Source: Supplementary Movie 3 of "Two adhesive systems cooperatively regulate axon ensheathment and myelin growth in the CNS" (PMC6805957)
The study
The authors remove adhesion molecules that link myelin to axons, singly and in combination, in zebrafish and mice, and examine how oligodendrocytes form myelin in the central nervous system.

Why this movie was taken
It follows individual myelin sheaths in living, anaesthetised zebrafish larvae from 3 days post-fertilization. Wild type is compared with caspr-/-mag-/- double mutants, which lack Caspr (an adhesion molecule of the paranodal axon-glia junction) and myelin-associated glycoprotein. Tg(mbp:EGFP-CAAX) labels the membrane of oligodendrocytes and their myelin sheaths, shown in greyscale. Frames are maximum intensity projections of confocal z-stacks (1 µm steps) of a detail of the anterior dorsal spinal cord, in side view with anterior left and dorsal up. Stacks were taken every 30 min; a clock is printed at top left. Scale bar 5 µm. A title card, "Myelin sheath retraction", opens the file; the last frame is labelled caspr-/-mag-/-. The genotypes probably play one after the other, but this is not certain.

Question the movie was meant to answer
How do the length and position of individual sheaths change over hours, and does this differ between the genotypes?

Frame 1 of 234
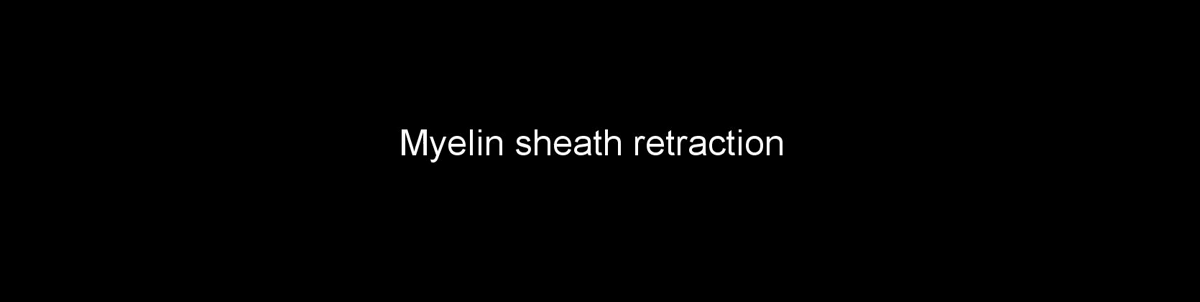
In the zebrafish spinal cord at 3 days post-fertilization, oligodendrocytes are in the middle of wrapping axons. Each cell sends out processes that sample nearby axons; a process that gains a stable hold spirals around the axon as a sheath, while its edges spread lengthwise. From other work in zebrafish, a young sheath can extend, shorten or be withdrawn completely, with most of this choice made within hours (PMC6912162). Two kinds of contact should help hold it in place. At a mature sheath's ends, paranodal loops bind axonal Caspr, which acts in a complex with contactin and faces glial neurofascin-155. At this age that seal is still forming: tagged Caspr first lies along the internode and marks the ends of only about half of sheaths at 3 days (PMC13298782). Along the internode, myelin-associated glycoprotein on the innermost glial membrane binds axonal gangliosides and other partners. Because the two act at different places, each may cover for loss of the other, which is why the double mutant is informative. The mbp:EGFP-CAAX reporter marks oligodendrocyte membrane only, so axons stay unseen and a lost sheath would appear as lost signal along its track.

This frame is a title card, "Myelin sheath retraction", with no tissue shown, so the state of the sheaths is still unknown. The title names the behaviour to test: whether established sheaths shorten or withdraw, and in which genotype.

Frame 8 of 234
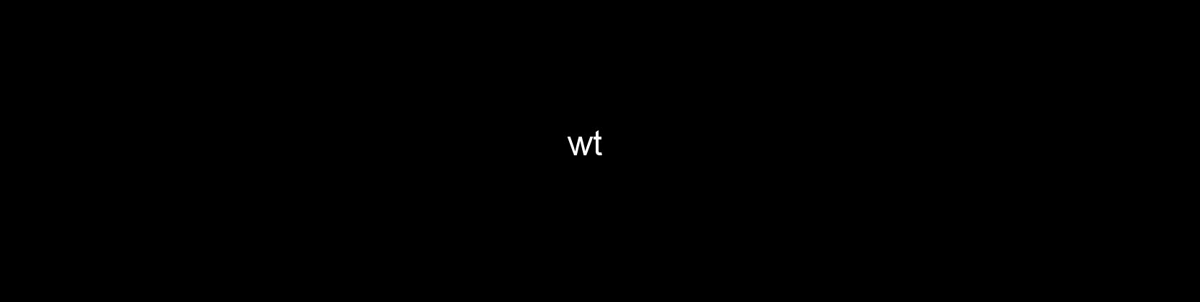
Wild-type larvae come first: this card reads "wt", so the oligodendrocytes that follow should carry both Caspr on the axon side and myelin-associated glycoprotein on their own side. No tissue is shown yet, so nothing can be said about sheath behaviour. The card does support the expected order, with the genotypes played one after the other and the double mutant at the end.

The wild-type sequence sets the baseline. Because young sheaths in normal zebrafish are known to lengthen, shorten and sometimes withdraw, a single retraction in the mutant would mean little by itself. What matters is how often, how far and how late wild-type sheaths pull back when both adhesion systems are intact. If adhesion normally anchors them, most sheaths here should hold their position or extend over the coming hours, with any retraction probably limited to short, newly formed ones.

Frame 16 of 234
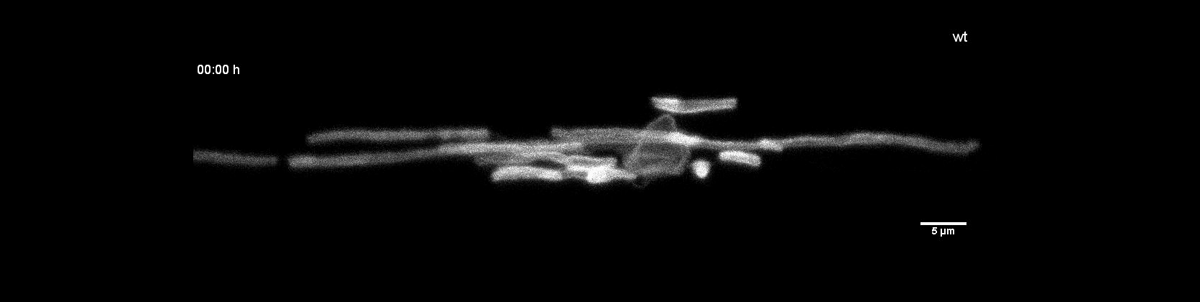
At time zero, a wild-type oligodendrocyte already holds a mixed set of sheaths. Its soma is probably the faintly outlined, roughly 7 µm body among them, with sheaths running anteriorly and posteriorly along the cord's longitudinal axons. The soma is dimmer than the sheaths, as expected if sheaths stack more mbp:EGFP-CAAX membrane in one place. Several sheaths show two bright edges with a paler core, fitting membrane wrapped around an unlabelled axon.

The longest sheaths reach about 30 µm, while a few near the soma are only about 4 to 10 µm. The short ones may be recent or less firmly held, making them the likeliest to change, but one time point cannot separate a growing sheath from a shrinking one. A compact bright spot beside them could be a very short sheath or gathered membrane. Farther anterior, two sheaths face each other end to end across a gap of about 1 µm, possibly a forming node, where neighbours could limit each other's extension.

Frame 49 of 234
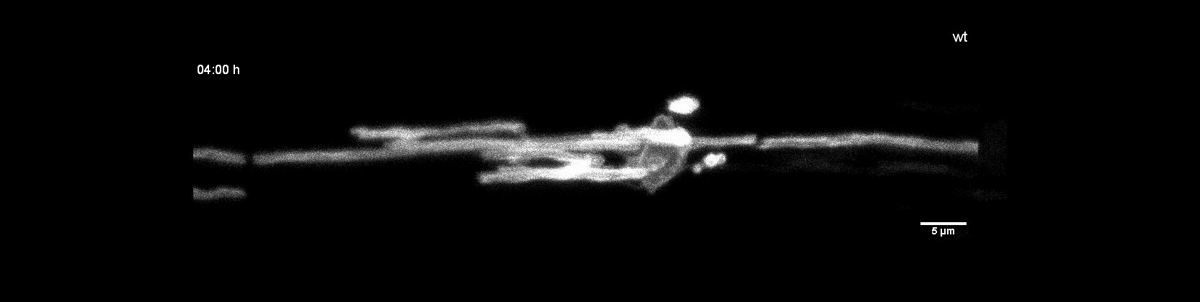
Wild-type sheaths retract too, so both adhesion systems together do not fix young sheaths in place. The 9 µm sheath dorsal to the soma kept its length for 2 h, then shortened mainly from its posterior end to a bright 3-4 µm body by 4 h, as if its membrane were gathered up. The 4 µm sheath posterior to the soma collapsed earlier, leaving beads on a fine strand, probably its process, along which they moved toward the soma.

Long sheaths withdraw as well, weakening my guess that only short ones would. A sheath over the soma, at least 16 and probably about 26 µm long, drew its posterior end in to the soma between 3 and 4 h while its anterior end began to follow, piling its membrane into a bright cap. The dorsal anterior sheath grew from about 19 to 25 µm by 3 h, then withdrew its anterior end roughly 7 µm by 4 h.

Neighbours grew meanwhile. One sheath beside the retracting dorsal one advanced its anterior end about 6 µm, another extended about 6 µm posteriorly past the soma, and the facing anterior ends moved about 4 µm anteriorly, still about 1 µm apart. Ends can thus advance at over 1 µm/h beside others that collapse, so the choice is made sheath by sheath.

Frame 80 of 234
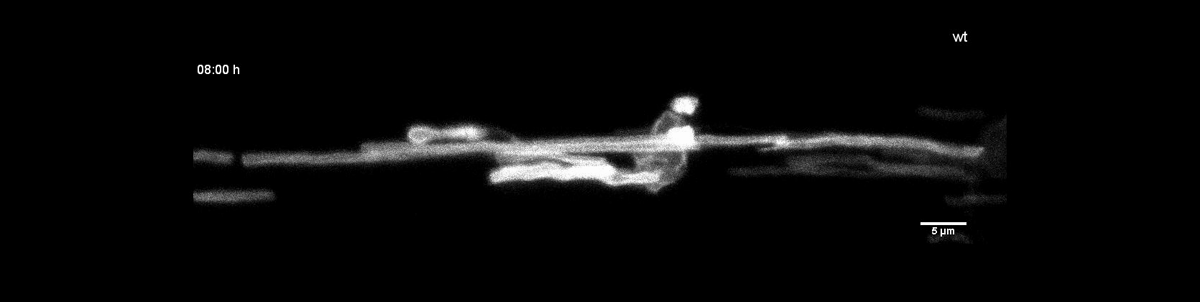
The wild-type oligodendrocyte keeps pruning some sheaths while others grow. Its dorsal anterior sheath shrank from about 19 to 8-9 µm, first mainly from its anterior end until about 5 h, then mainly posteriorly after 6 h. The anterior tip swelled into a loop, probably membrane loosening from its axon, and a faint strand still joins the posterior end. The sheath over the soma finished collapsing by 5 h, leaving only a cap of about 4 µm.

Posterior to the soma, the last bead lay on a strand from the cell at 6-7 h and was gone by 8 h, so that sheath was eliminated entirely, probably by return along its process. The cap and the body dorsal to the soma persist, so shrinkage and final clearance can be hours apart. A dim dorsal posterior sheath of about 9 µm, probably another cell's, also begins drawing in its anterior end, by 2-3 µm.

Meanwhile, the ventral anterior sheath extended posteriorly by about 3 µm, and the sheath beside the retracting one advanced 3 µm anteriorly until 6 h, then stalled. The one growing posteriorly ran about 3 µm past the tip of the next sheath, over it or on a neighbouring axon. The facing anterior ends crept another 1-2 µm anteriorly with their gap intact, strengthening the idea that they move as a pair.

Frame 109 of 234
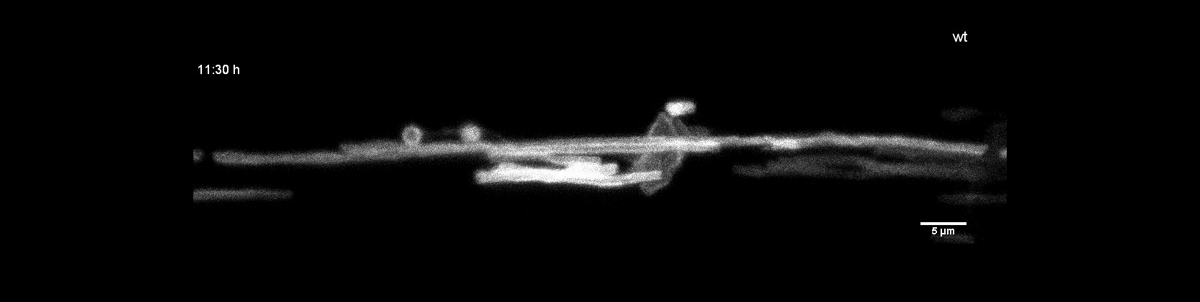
The wild-type oligodendrocyte has almost finished dismantling its dorsal anterior sheath. By 8.5 h the remaining sheath had thinned in the middle to a fine strand between two beads. The anterior bead stays hollow. The posterior one, compact and bright until about 10 h, then dims and shrinks to about 2 µm, probably as membrane is returned to the cell or degraded. The beads stay about 6 µm apart, so its membrane gathered at two sites rather than one.

The cap over the soma shrinks from 8 h and is almost gone by 11 h, so this long sheath is now cleared about six hours after it collapsed. A sheath on a slightly more ventral track lengthens beneath it, its posterior end moving steadily about 3 µm past the soma. That is most simply a neighbour growing, though some of the cap's membrane could feed it. The compact body dorsal to the soma persists.

The dim dorsal posterior sheath draws in its anterior end by another 2-3 µm while its posterior end stays put. From about 10.5 h a dim new patch of membrane appears just posterior to the soma. The facing anterior ends shift about 3 µm farther anteriorly, with the gap kept near 1-1.5 µm, and the ventral sheaths lengthen by 1-2 µm.

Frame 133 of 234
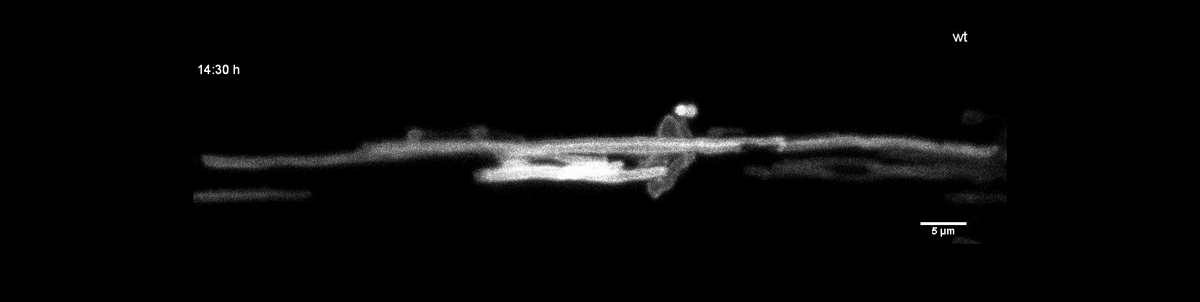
The wild-type oligodendrocyte is removing the last membrane of its dorsal anterior sheath. The hollow anterior bead loses its round form between 12 and 12.5 h, and the posterior bead dims over the same hour. By 14.5 h only faint stubs remain at both sites, so this formerly 25 µm sheath is nearly eliminated. Whether its membrane was recycled to the cell or degraded cannot be told here.

The compact body dorsal to the soma rounds from about 3 to 2 µm by 13.5 h, then appears as two adjoining bright balls. This suggests detached myelin being broken up, perhaps inside a phagocyte, although no unlabelled cell would be seen. The dim dorsal posterior sheath withdraws its anterior end another 2 µm to a stub of 2-3 µm; its posterior end holds, so this is a slow retraction and not tissue drift.

Growth goes on beside these losses. The ventral sheath passing the soma extends about 2 µm farther posteriorly at its earlier pace, although the cap has gone, which supports ordinary lengthening. The ventral anterior sheath gains about 2 µm. The dim membrane posterior to the soma has lengthened to about 4 µm along the axon axis, possibly a new sheath, so the cell may still be starting contacts while it prunes others.

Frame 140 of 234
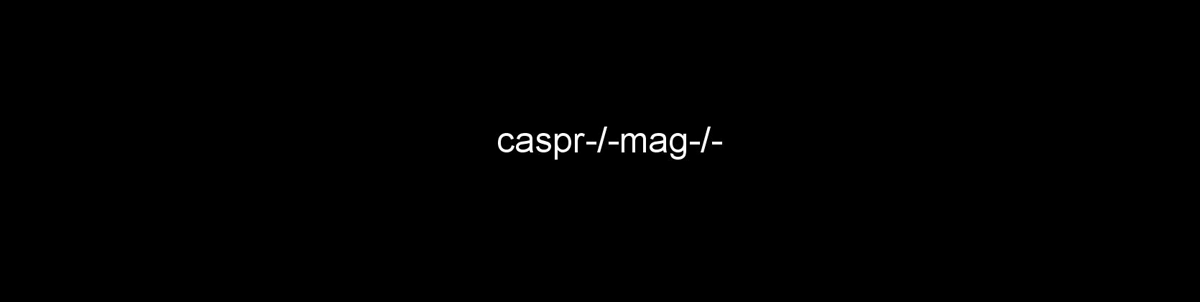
The movie now turns to the caspr-/-mag-/- double mutant, confirming the genotypes play in sequence. This card shows no tissue, so the mutant sheaths cannot be judged yet.

The wild-type view leaves a demanding baseline. Over 14.5 h it lost two long sheaths almost completely, one that had reached about 25 µm and one over the soma of similar probable length, cleared a 4 µm one and reduced a 9 µm one to a compact body. Beside them several sheath ends advanced by roughly 10 µm, and the facing anterior ends moved about 9 µm with their gap kept. Retraction alone therefore cannot define the mutant; vigorous lengthening is as much a wild-type trait.

Without axonal Caspr, paranodal loops should grip the axon less firmly, so sheath ends might slip back, overrun a neighbour or advance more slowly; other work finds shorter sheaths when Caspr is lost (PMC6912162). Without myelin-associated glycoprotein, the inner membrane should hold less well along the internode. If the two systems back each other up, long sheaths should withdraw more often, faster or further. If other adhesion molecules suffice, the turnover should look like wild type. One region per genotype can illustrate a difference but not measure its frequency.

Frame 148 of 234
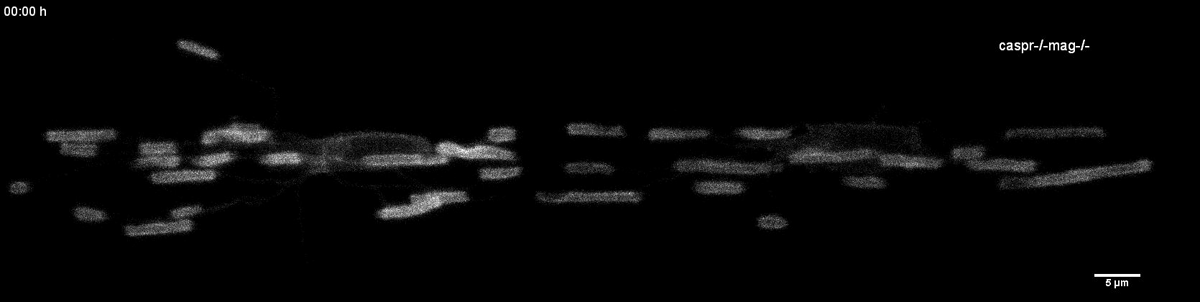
Oligodendrocytes lacking both Caspr and myelin-associated glycoprotein still select axons and wrap them. At time zero, two probable somata, dim elongated outlines about 12-14 µm long, lie among roughly 30 sheaths running along the cord's axis, some with paired bright edges around an unlabelled core. Fine processes fan out from the anterior cell toward sheaths, including ventral ones. Other adhesion molecules or signals must therefore suffice to start ensheathment.

These sheaths are short: many are only about 3-8 µm, and the longest, posterior one reaches about 16 µm, against about 30 µm in the wild-type view. Weak anchoring could limit lengthening or have already allowed retraction, but these cells may simply have begun myelinating more recently, so length alone does not show a defect.

Posterior to the anterior soma, two sheaths overlap in a bright crossing. One may have overrun its neighbour, or they may lie on different axons superimposed by projection. Whether the short sheaths now extend or withdraw is the informative test.

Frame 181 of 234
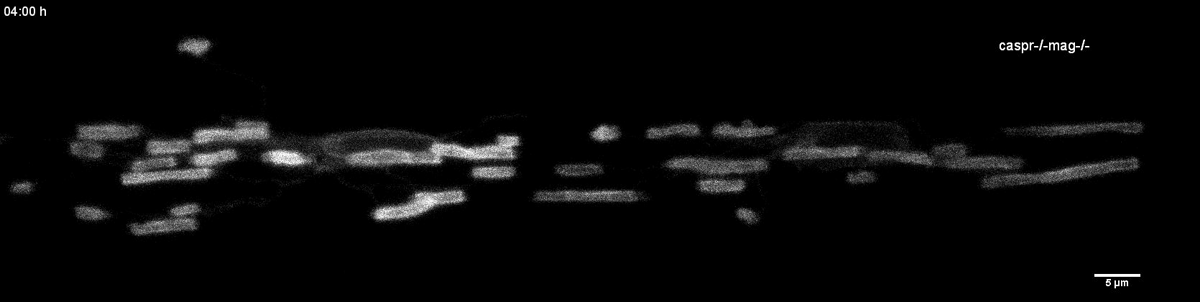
The double-mutant oligodendrocytes remodel their sheaths without collapsing them wholesale: none of the sheaths I followed is fully lost by 4 h. Some do retract. The isolated dorsal sheath, about 5-6 µm at 1 h, contracts to about 3.5 µm and thickens, suggesting its membrane gathers as in wild type. Between the two somata, a 6 µm dorsal sheath pulls in its anterior end within 30 min, then shrinks to a bright 3 µm body by 4 h. A small ventral sheath also shrinks and rounds.

Others extend. An anterior sheath lengthens from about 7 to 10 µm, mainly anteriorly at 1-2.5 h. The most posterior dorsal sheath then grows at both ends to about 15 µm by 4 h, so lengthening near 1 µm/h is possible without Caspr or myelin-associated glycoprotein.

Two sheaths seem to move bodily first. That posterior one carries both ends about 3 µm posteriorly in the first hour at 10-11 µm length, while the long sheath ventral to it stays put. The most anterior dorsal sheath shifts about 3 µm posteriorly by 4 h at nearly constant length. They may be sliding on weakly gripped axons, though coordinated remodelling of both ends could explain this. So far, retraction is not clearly greater than in wild type.

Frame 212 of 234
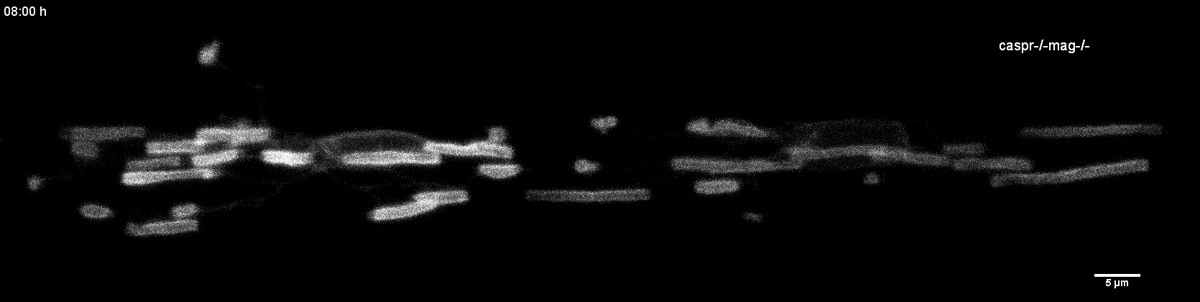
The double mutant's oligodendrocytes now collapse several sheaths, though none of those followed has fully disappeared. The isolated dorsal sheath has probably lost its axonal hold: its membrane turns off the axon axis by 5 h, stretches toward its faint process at 6-7 h, then compacts to about 2 µm by 8 h, as though pulled back along that process.

Between the somata, a ventral 5 µm sheath shrinks mostly at 5-6 h to a 2 µm bead. A dorsal one of about 5.5 µm collapses abruptly around 6.5 h, and its bead then moves some 3 µm posteriorly to its neighbour. Two small ventral sheaths shrink, one nearly to nothing. Faint strands run from two of the beads between the somata toward the posterior soma, so most of these losses probably belong to one cell, each bead still tethered to its process.

Yet neighbours gain about 2 µm, including the anterior sheath I suspected of sliding, which now extends anteriorly; this weakens that reading. Growth therefore needs neither Caspr nor myelin-associated glycoprotein. At least six sheaths have now shrunk to compact bodies, but among roughly 30. The wild-type view had four collapsed or deeply retracted by 8 h among far fewer, so retraction is not more common per sheath here.

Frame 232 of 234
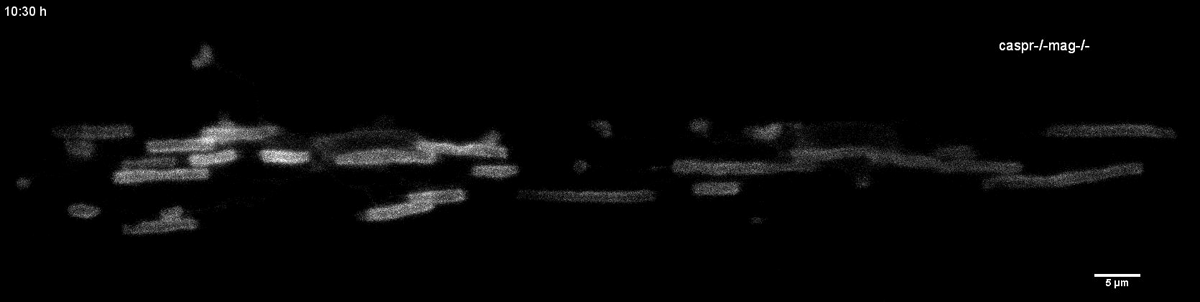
The double-mutant oligodendrocytes mostly hold their sheaths now, but retraction continues at a few sites. Just anterior to the posterior soma, the roughly 6 µm dorsal sheath draws in its anterior end by about 3.5 µm from around 9.5 h, leaving the collapsed bead it had touched isolated. It concentrates into a 3-4 µm body, so here an end gives way first. The most posterior dorsal sheath again shifts posteriorly, its posterior tip advancing 1-2 µm and its anterior end drawing in 2-3 µm after 9 h, so it is displaced along its axon more than it is lost.

The beads between the somata become smaller and dimmer, and the small ventral one is almost gone. Stable sheaths dim too, probably by bleaching, but the beads lose signal faster, so slow membrane return or breakdown is likely. The detached dorsal body persists, so clearance again lags collapse.

The ventral sheath between the cells gains about 1 µm, and most sheaths on the anterior cell change little. Weaker anchoring of some sheaths fits, but age differences and these single regions still prevent a firm genotype comparison.

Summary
Oligodendrocytes wrap many axons, then sort the resulting sheaths by lengthening some and withdrawing others. The wild-type region did both over 14.5 h. Its dorsal anterior sheath grew from about 19 to 25 µm by 3 h, then retracted to faint stubs by 14.5 h. A sheath over the soma, probably about 26 µm, collapsed to a 4 µm cap between about 3 and 5 h and was almost gone by 11 h. A 4 µm sheath was gone by 8 h, and a 9 µm one contracted to a bright body that persisted. Beside them several sheath ends advanced by roughly 10 µm.

The caspr-/-mag-/- cells also formed sheaths and extended some, one anterior sheath from about 7 to 10 µm and one posterior sheath from 11 to about 15 µm or more. At least six of roughly 30 sheaths shrank to compact bodies or beads over 10.5 h, several between 4 and 8 h; most others stayed or grew slightly. Adhesion through Caspr and myelin-associated glycoprotein is therefore not essential for wrapping or lengthening. It probably helps sheaths grow and hold, but other contacts and unseen axonal signals must also influence which ones survive.

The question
The movie answers partly. Individual sheaths change length over hours in both genotypes: ends advance and draw in, some sheaths shift along the axon, and some collapse. Wild-type frames 16 to 133 show loss of two long sheaths, elimination of a short one and strong growth of neighbours. Mutant frames 148 to 232 show collapse at more sites, alongside modest growth.

Counted per sheath, collapse was not more frequent in the mutant: about six of 30, against at least four of roughly 15 in wild type over a somewhat longer time. The deepest retractions were wild type. The clearer contrast is growth, since few mutant ends advanced as far as wild-type ones. That fits other work, in which loss of Caspr shortens sheaths (PMC6912162) and cntn1b-/-mag-/- cells extend sheaths more slowly, retracting about 20% of them against 10% in wild type (PMC13298782). The mutant sheaths here may also be younger, so a firm comparison needs sheaths matched for age and length across many animals.

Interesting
1. Facing wild-type sheath ends moved about 7 µm anteriorly by 11 h, and about 9 µm by the end, while keeping a gap near 1-1.5 µm. A forming node may be mobile, with one sheath yielding as the other advances. Nearby sheath ends moved no more than about 2 µm, so tissue growth explains little of it. I am confident of the paired movement, less of its cause. Imaging axonal nodal markers with both sheaths would test this.

2. Collapse and clearance are separate: bright bodies in both genotypes persisted for hours. The wild-type body that became two balls might lie inside a phagocyte. The delay is clear; the fate is a guess. Labelling microglia and lysosomes, or photoconverting sheath membrane, would separate engulfment from recycling.

3. Mutant collapses clustered between the two somata, with strands from some beads leading toward the posterior soma, while many sheaths on the anterior cell lasted. One cell's maturation stage, or the axons it chose, could explain this. Confidence is low with one region. Single-cell labelling with axon labels and activity reporters would distinguish these.

